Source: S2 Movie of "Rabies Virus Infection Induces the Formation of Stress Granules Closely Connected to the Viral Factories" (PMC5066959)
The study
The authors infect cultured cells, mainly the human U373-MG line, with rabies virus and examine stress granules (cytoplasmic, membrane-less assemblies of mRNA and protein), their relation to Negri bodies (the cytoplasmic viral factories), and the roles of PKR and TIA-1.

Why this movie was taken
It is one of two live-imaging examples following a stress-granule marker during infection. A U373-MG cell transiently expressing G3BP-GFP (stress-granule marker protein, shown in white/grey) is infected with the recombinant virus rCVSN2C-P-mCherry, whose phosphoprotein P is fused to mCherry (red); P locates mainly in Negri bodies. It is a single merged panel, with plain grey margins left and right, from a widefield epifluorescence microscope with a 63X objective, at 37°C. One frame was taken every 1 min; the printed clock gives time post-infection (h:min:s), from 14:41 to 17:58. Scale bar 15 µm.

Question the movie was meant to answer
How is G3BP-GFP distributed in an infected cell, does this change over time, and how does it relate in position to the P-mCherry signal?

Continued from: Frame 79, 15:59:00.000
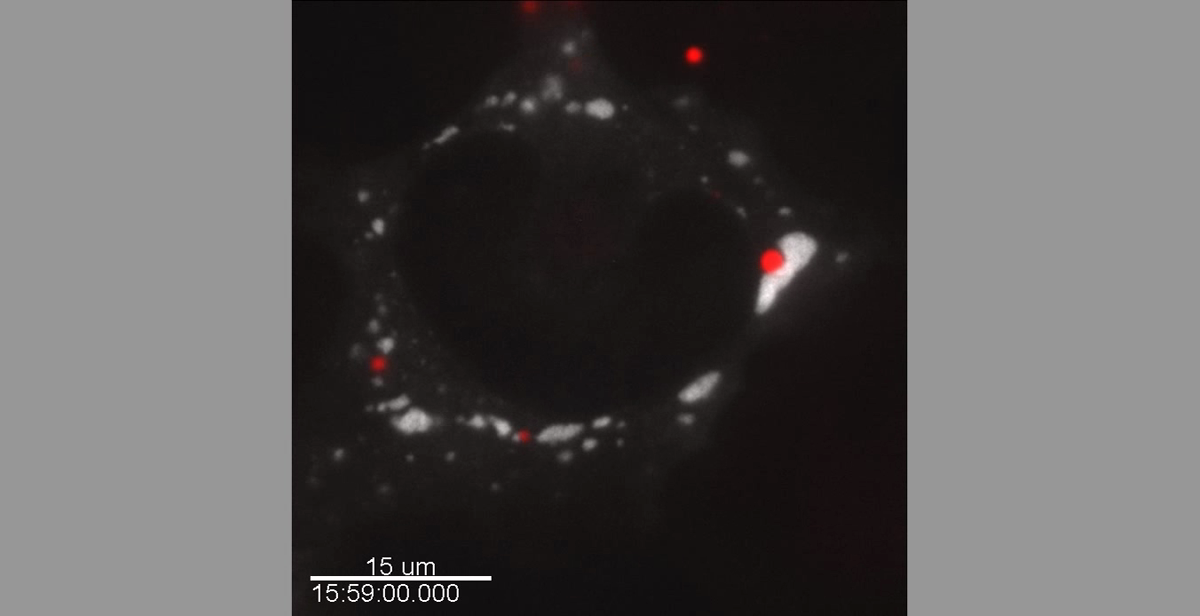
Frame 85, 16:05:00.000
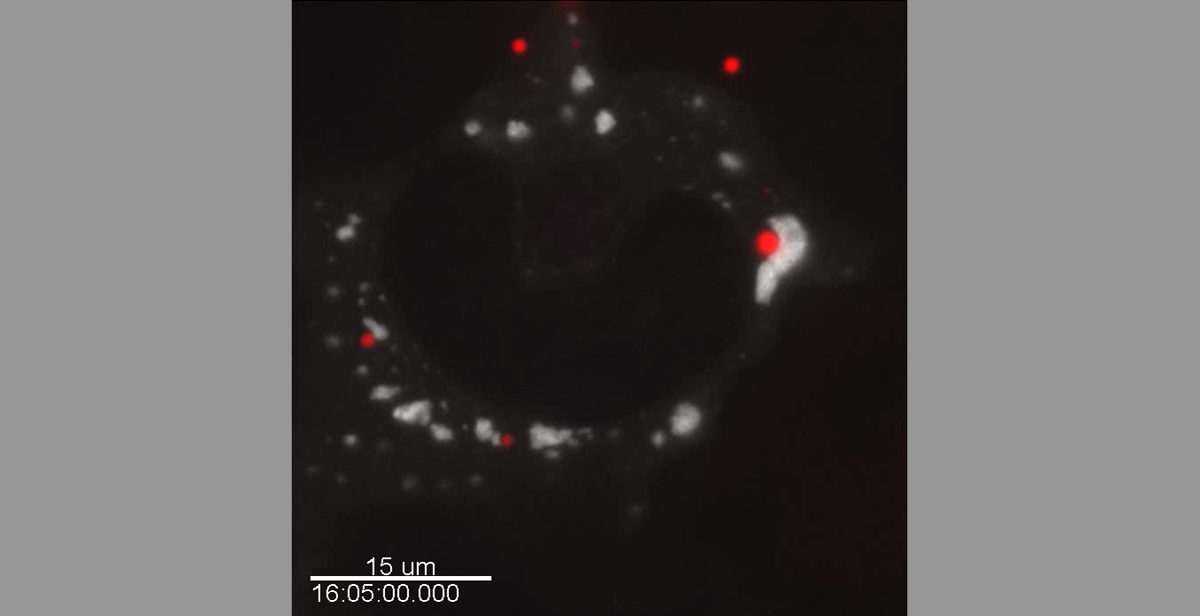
The third round of stress granules persists at 33 min, so this cell now appears to hold its mRNA in arrest rather than cycling it. Remodelling continues without dissolution. The drawn-out granule between nucleus and membrane stretches to almost 5 µm at 16:00, shortens, and becomes a bilobed lump at 16:02, then a compact body about 2.5 µm across by 16:03. Its recoil, as it slides into roomier cytoplasm, supports reversible deformation by confinement or pulling. Its slightly lumpy outline still fits a viscous condensate.

In the upper lobe, rows of small granules gather into a few compact bodies by 16:05, so coalescence still outweighs visible new assembly.

Beside the large Negri body, the wedge broadens by 16:02, then narrows and bends into a crescent around the factory's outer face. The Negri body stays round, as if the softer or weaker-tension granule yields to it; squeezing by the nearby margin could also contribute. A granule again touches the small factory across the cell, but P and G3BP still do not visibly mix.

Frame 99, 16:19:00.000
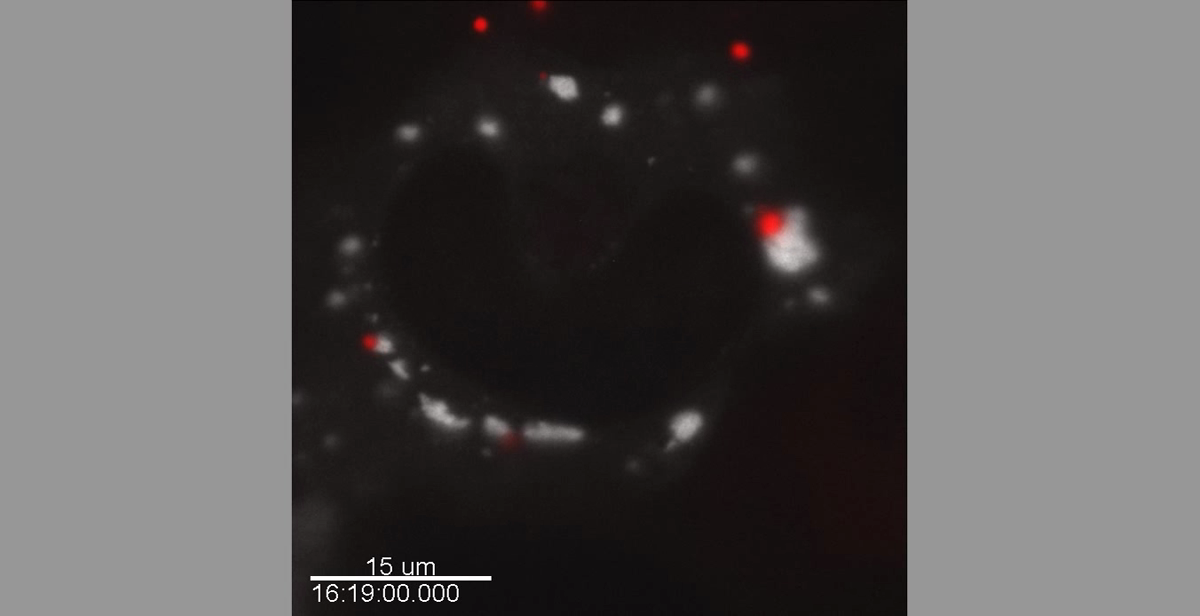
The third round of stress granules persists at 47 min with no return to diffuse G3BP, so translational arrest probably continues. The crescent beside the large Negri body withdraws its tail by 16:07 and gathers into a compact mass about 4 by 3 µm by 16:10. It is roundest then, up to about 16:13, and afterwards lengthens again, becoming angular and notched by 16:19. Surface tension can therefore overcome its bending, but does not hold it round. The Negri body stays round and attached at one edge: the two condensates remain in contact, but the granule does not steadily spread around the factory, and any overlap is probably stacking in depth.

In the upper lobe, neighbouring granules touch at 16:10 and merge into one compact body by 16:14. Fine foci seem to vanish across the cell, but focus softens from about 16:07, so this loss cannot be read as coalescence. Along the lower nuclear border, a granule instead flattens into a strip about 5 µm long, so confinement or pulling still wins there. A small granule appears outside the large mass by 16:14, possibly shed from it.

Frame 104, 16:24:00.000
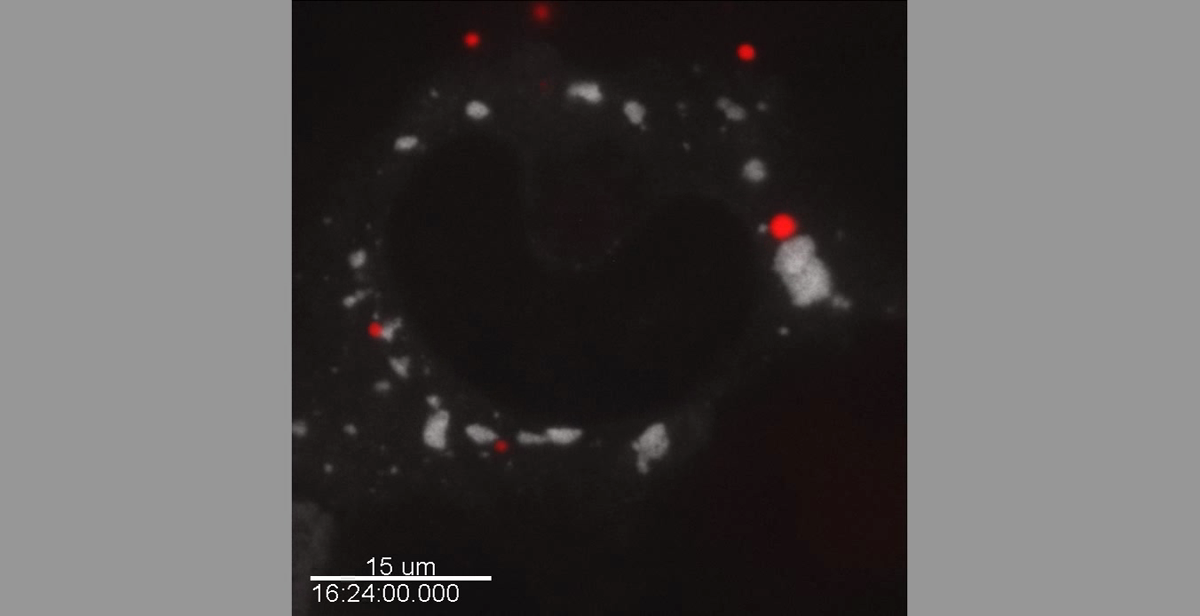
The third round of stress granules persists at 52 min, with no return of G3BP to a smooth cytoplasmic pool, so mRNA probably remains arrested. Sharper focus at 16:23 reveals many fine foci, especially around the small Negri body across the cell. Most were probably hidden by defocus rather than absorbed into larger granules, although some could be newly formed. Small granules therefore coexist with large ones after almost an hour, so coarsening is far from complete.

The large granule mass is lobed and internally uneven at 16:24, about 5.5 µm long, while the Negri body beside it is smooth and round. This favours a viscous cluster of incompletely fused granules, and blur probably exaggerated its earlier rounding. The factory shifts to the mass's tip by 16:22 and touches it only edge to edge by 16:24, strengthening the case that their earlier overlap was stacking in depth. P and G3BP remain separate.

Under the nucleus, the strip thins at one point and is nearly divided by 16:24, so remodelling includes breakup as well as fusion.

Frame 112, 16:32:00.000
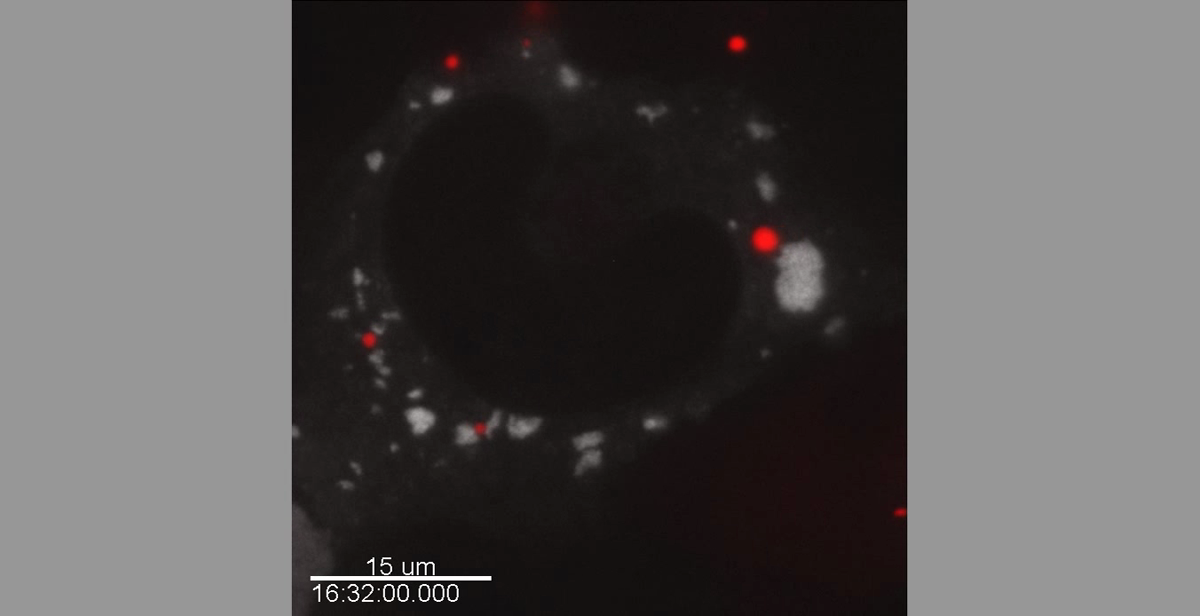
The third round of stress granules reaches 60 min but is starting to give up its G3BP. The smaller granules together lose about a quarter of their signal between 16:25 and 16:32, mostly after 16:30, and the cytoplasm brightens slightly. The large Negri body stays equally sharp, so defocus is an unlikely cause, and the large mass keeps its signal, which argues against bleaching. Arrest is probably beginning to lift.

Breakup now rivals fusion. The lobed granule below the nucleus stretches at 16:25 and sheds a piece by 16:27, which moves along the nuclear border toward the large Negri body. The remainder divides into two closely spaced fragments by 16:31. The thinned strip next to it also separates. Pulling by motors or flow, or loss of cohesion as mRNA leaves, could explain this.

The large mass holds together: it bends into a C by 16:27, shows internal gaps at 16:29, then closes into a compact body about 6 by 4 µm by 16:32. This supports a deformable, incompletely fused cluster. A narrow gap now separates it from the round Negri body, so contact is reversible. At the lower nuclear border, a small factory nestles among granules without visible mixing.

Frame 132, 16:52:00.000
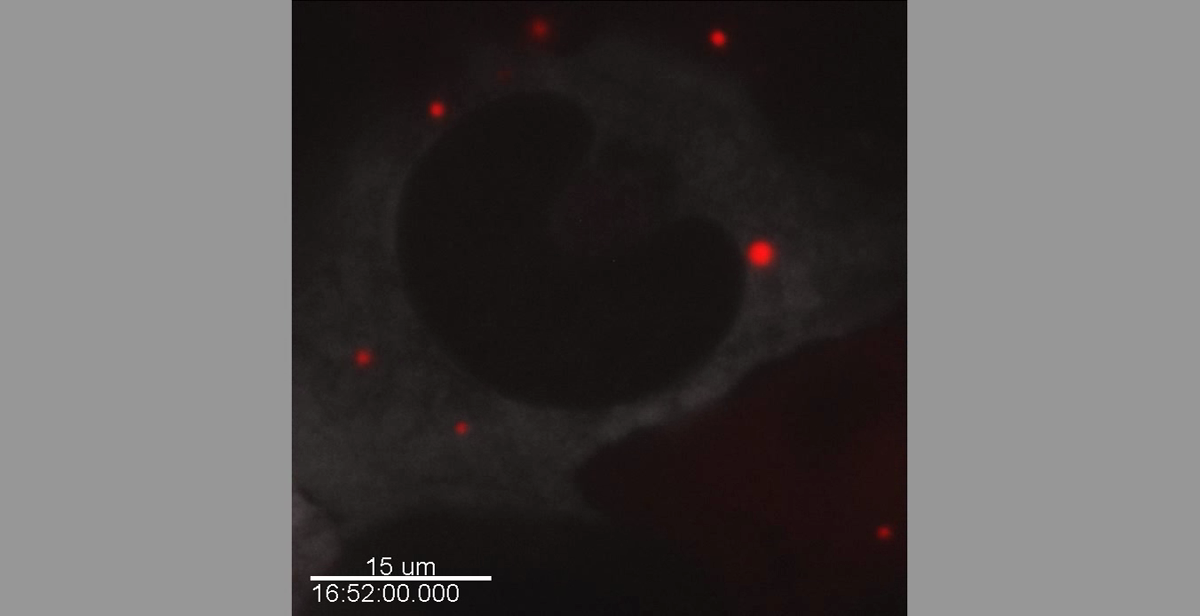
The third round of stress granules dissolves completely, returning G3BP to the soluble pool about 77 min after onset. The cytoplasm brightens as granules fade, arguing against bleaching, and the large Negri body stays sharp, arguing against defocus. The prolonged arrest was therefore reversible, and my 16:05 suggestion that cycling had given way to sustained arrest was premature.

Small granules go first. By 16:35 they hold only about half the signal they had ten minutes earlier, although the two fragments below the nucleus have rejoined. By 16:40 only about a tenth is left, and by 16:42 mere specks remain near the lower factory. The large mass lasts longest: ragged by 16:39, porous by 16:42, a faint patch at 16:45 and gone by about 16:50. It fades several-fold while its outline hardly shrinks until 16:43, as expected if mRNA leaves throughout a porous cluster rather than from the surface of a smooth drop. Its size probably delays clearance, though lingering local stress could too.

Translation has probably resumed, through eIF2α dephosphorylation or falling PKR activity. The Negri bodies persist, so they do not depend on granules for their integrity.

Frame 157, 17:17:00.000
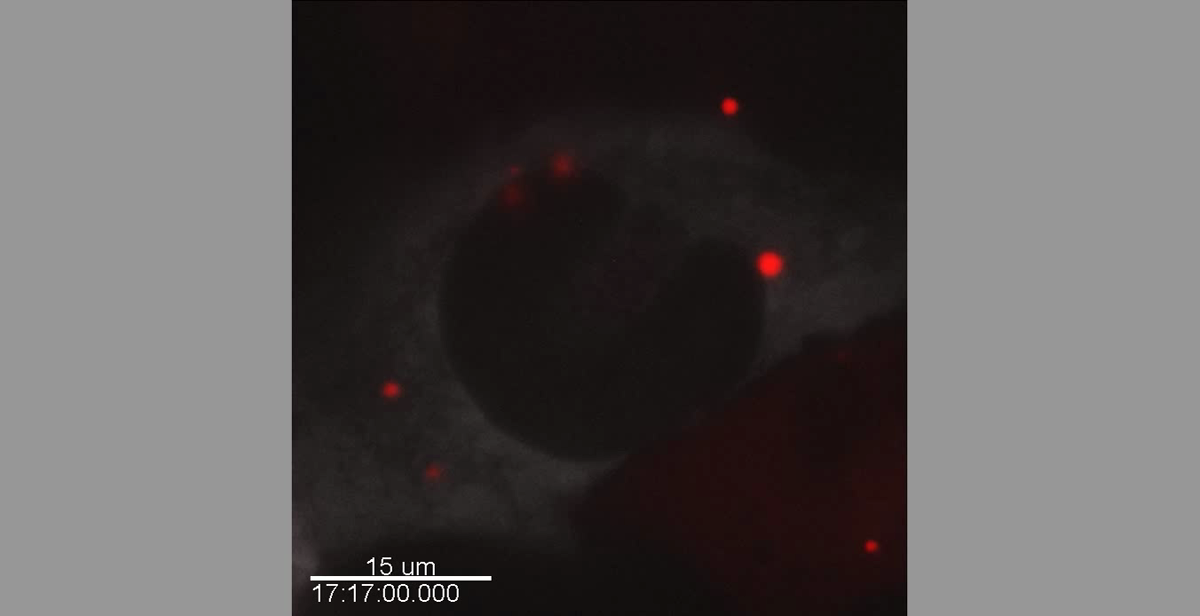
G3BP stays in the soluble pool throughout this interval, making it the longest granule-free pause so far: at least 25 min, against about 15 min and 9 min after the first two rounds. The reporter is smooth at 16:56 and in each later view, while the large Negri body stays sharp, so translation has probably stayed recovered. After so long an arrest, accumulated GADD34 could be holding eIF2α dephosphorylated, though neither is measured.

The cell changes shape without making granules. The nucleus shifts several micrometres toward the lower margin, where an infected neighbour filled with diffuse P-mCherry now abuts the cell. Cytoplasm between nucleus and neighbour is squeezed to almost nothing by 17:09, and the nuclear hollow narrows. Crowding or margin movement therefore does not suffice for assembly, as at 15:30.

The large Negri body is clearly oval only at 17:09, against the nuclear end, and rounds up within a minute; known Negri bodies are liquids that deform reversibly at barriers (PMC5498545). Two smaller ones near the far nuclear end approach from about 11 to 5 µm apart. They sit in faint diffuse P-mCherry continuous with the region beyond the upper margin, so they probably belong to an overlapping neighbour.

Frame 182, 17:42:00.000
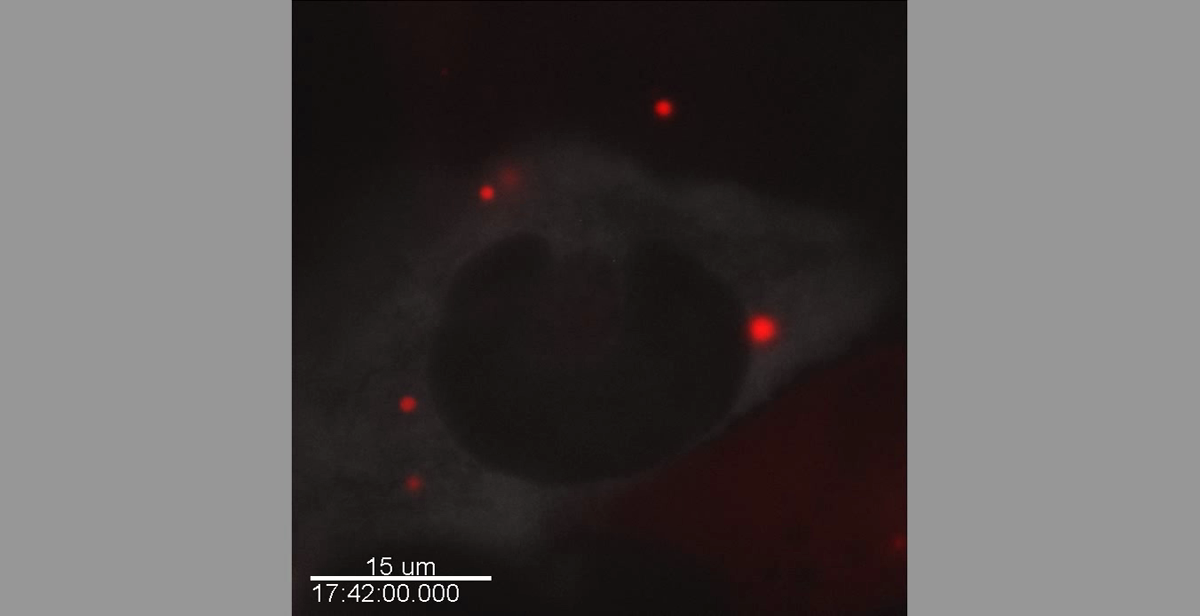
G3BP stays soluble, extending the granule-free pause to at least 50 min. Each view shows smooth reporter, and sharp small Negri bodies argue against defocus hiding granules. Translation has probably stayed recovered while the factories persist. Either the eIF2α kinase signal has weakened, or the feedback that removes phosphate, such as accumulated GADD34, is holding it below threshold; diffuse G3BP cannot distinguish these.

The cell still reshapes, with the infected neighbour pressed along its lower margin. The extension beyond the large Negri body narrows to a visible tip by 17:42, yet no granules form in this region, which led earlier rounds. Retraction is therefore not sufficient even here, weakening my 15:15 suggestion that it helps lower the local threshold.

The nuclear hollow opens wider. The large factory slides about 5 µm along the envelope toward the lower margin; it is oval for three minutes around 17:32, drawn out along the envelope, and then rounds up, as a liquid pressed against a barrier would. The paired factories beyond the far nuclear end, probably the neighbour's, approach to about 2 µm without fusing; their different sharpness suggests they lie at different depths.

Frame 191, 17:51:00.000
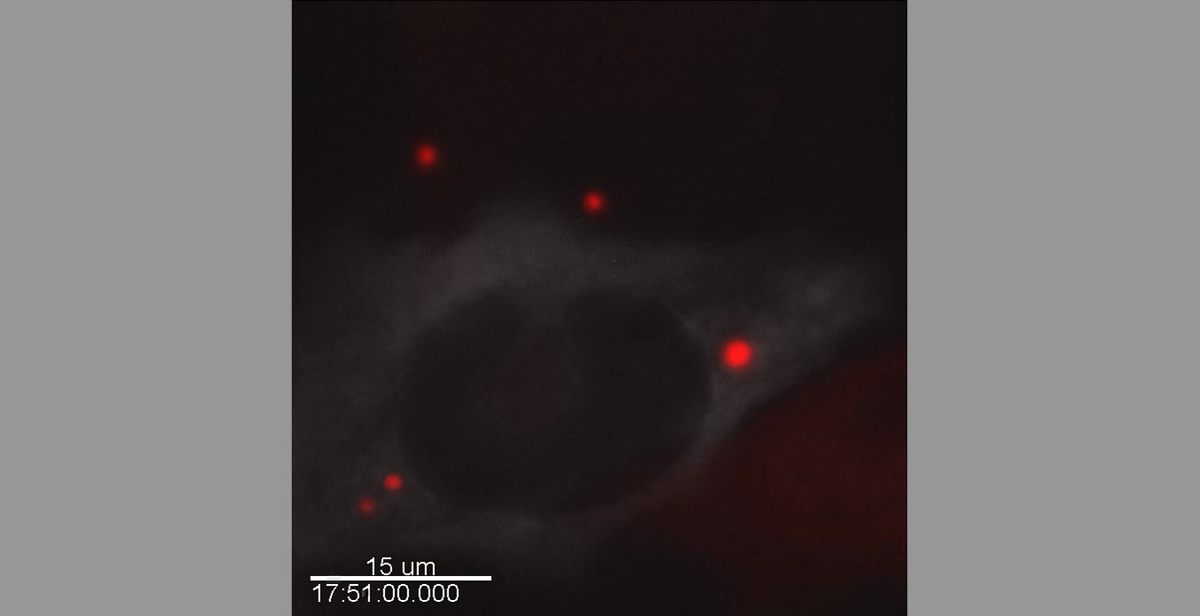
G3BP remains mostly soluble, but its even spread is breaking down where earlier rounds began. Through 17:49 the reporter is smooth; by 17:51 the cytoplasm beyond the large Negri body is mottled, with vague brighter patches. This could be early condensation of a fourth round, yet the patches have far less contrast than the first foci of earlier rounds, so uneven thickness as the cell reshapes is more likely.

The paired small factories appear to fuse. They overlap at 17:47, and from 17:48 only one body remains, already round, about 1.8 µm wide against about 1.4 µm, and holding roughly the pair's combined P-mCherry. That conservation argues against one having left focus, although stacking in depth remains possible; Negri bodies readily fuse and round up in other work (PMC5498545). The merged body travels about 4 µm and by 17:51 lies well outside the visible cytoplasm, as expected if a neighbour owns it.

Meanwhile the upper margin draws downward, the nucleus shifts and flattens, and the large factory separates slightly from the envelope while staying round, so envelope contact is not needed to maintain it.

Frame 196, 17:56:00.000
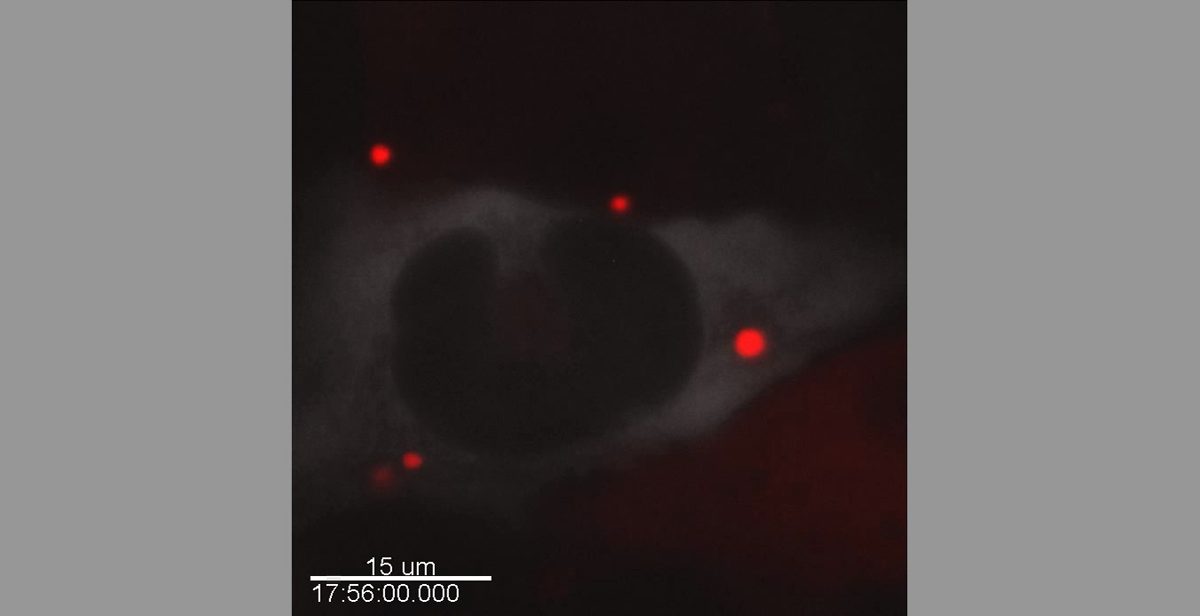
G3BP stays soluble, so the mottling at 17:51 did not become a fourth round of stress granules. The patches beyond the large Negri body turn streaky at 17:53, fade by 17:54 and are gone by 17:55. The nuclear border is sharp by then, so defocus is unlikely to hide granules. They were probably uneven thickness or organelles excluding the reporter as the cell reshaped, although an aborted, sub-threshold condensation remains possible. The granule-free pause now exceeds an hour, so translation has probably stayed recovered.

The nucleus travels about 5 µm toward the upper margin and its hollow reopens, leaving almost no cytoplasm between envelope and margin at its top; this crowding again induces no granules. Cytoplasm refills the opposite side, and the gap between envelope and large factory widens from about 1 to 3 µm, so the two are not rigidly linked. The factory looks slightly oval at 17:55 and rounder a minute later, fitting liquid-like recovery, though motion during exposure could contribute.

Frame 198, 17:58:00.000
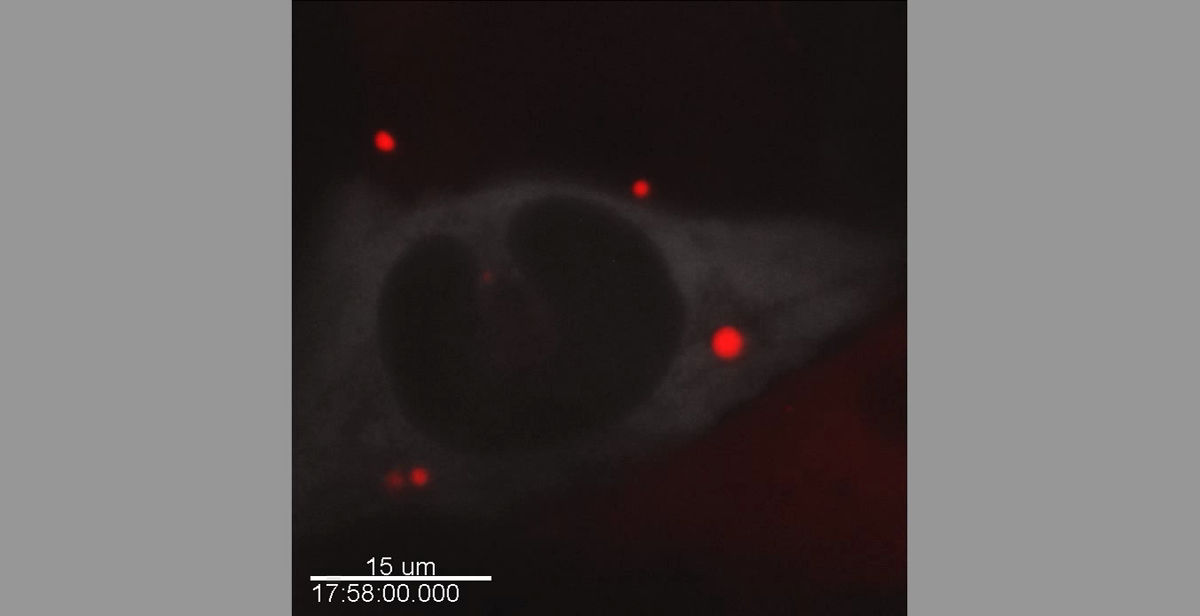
G3BP is still in the soluble pool as recording ends, more than an hour after the third round of stress granules cleared. Faint streaks beyond the large Negri body at 17:58 are not discrete foci, and probably mark uneven thickness or organelles. Translation has probably stayed recovered, but this late pause cannot show whether cycling has ended.

The nucleus turns slightly and its hollow narrows at the mouth. The large factory moves nearly 2 µm the same way, keeping roughly the same gap from the envelope, so flow or shared cytoskeletal forces probably carry both. A tiny P-mCherry focus is visible in the hollow at 17:58, much like one that flickered there at 17:49. Such specks could be small factories passing through focus, or condensed nucleocapsids, which in other work are ejected from Negri bodies and carried along microtubules (PMC5498545).

Across the recording, G3BP condensed in three reversible rounds of about 13, 8 and 77 min. Granules often touched Negri bodies without visible mixing, and the factories outlasted every round, consistent with recurrent translational arrest alongside separate viral compartments.

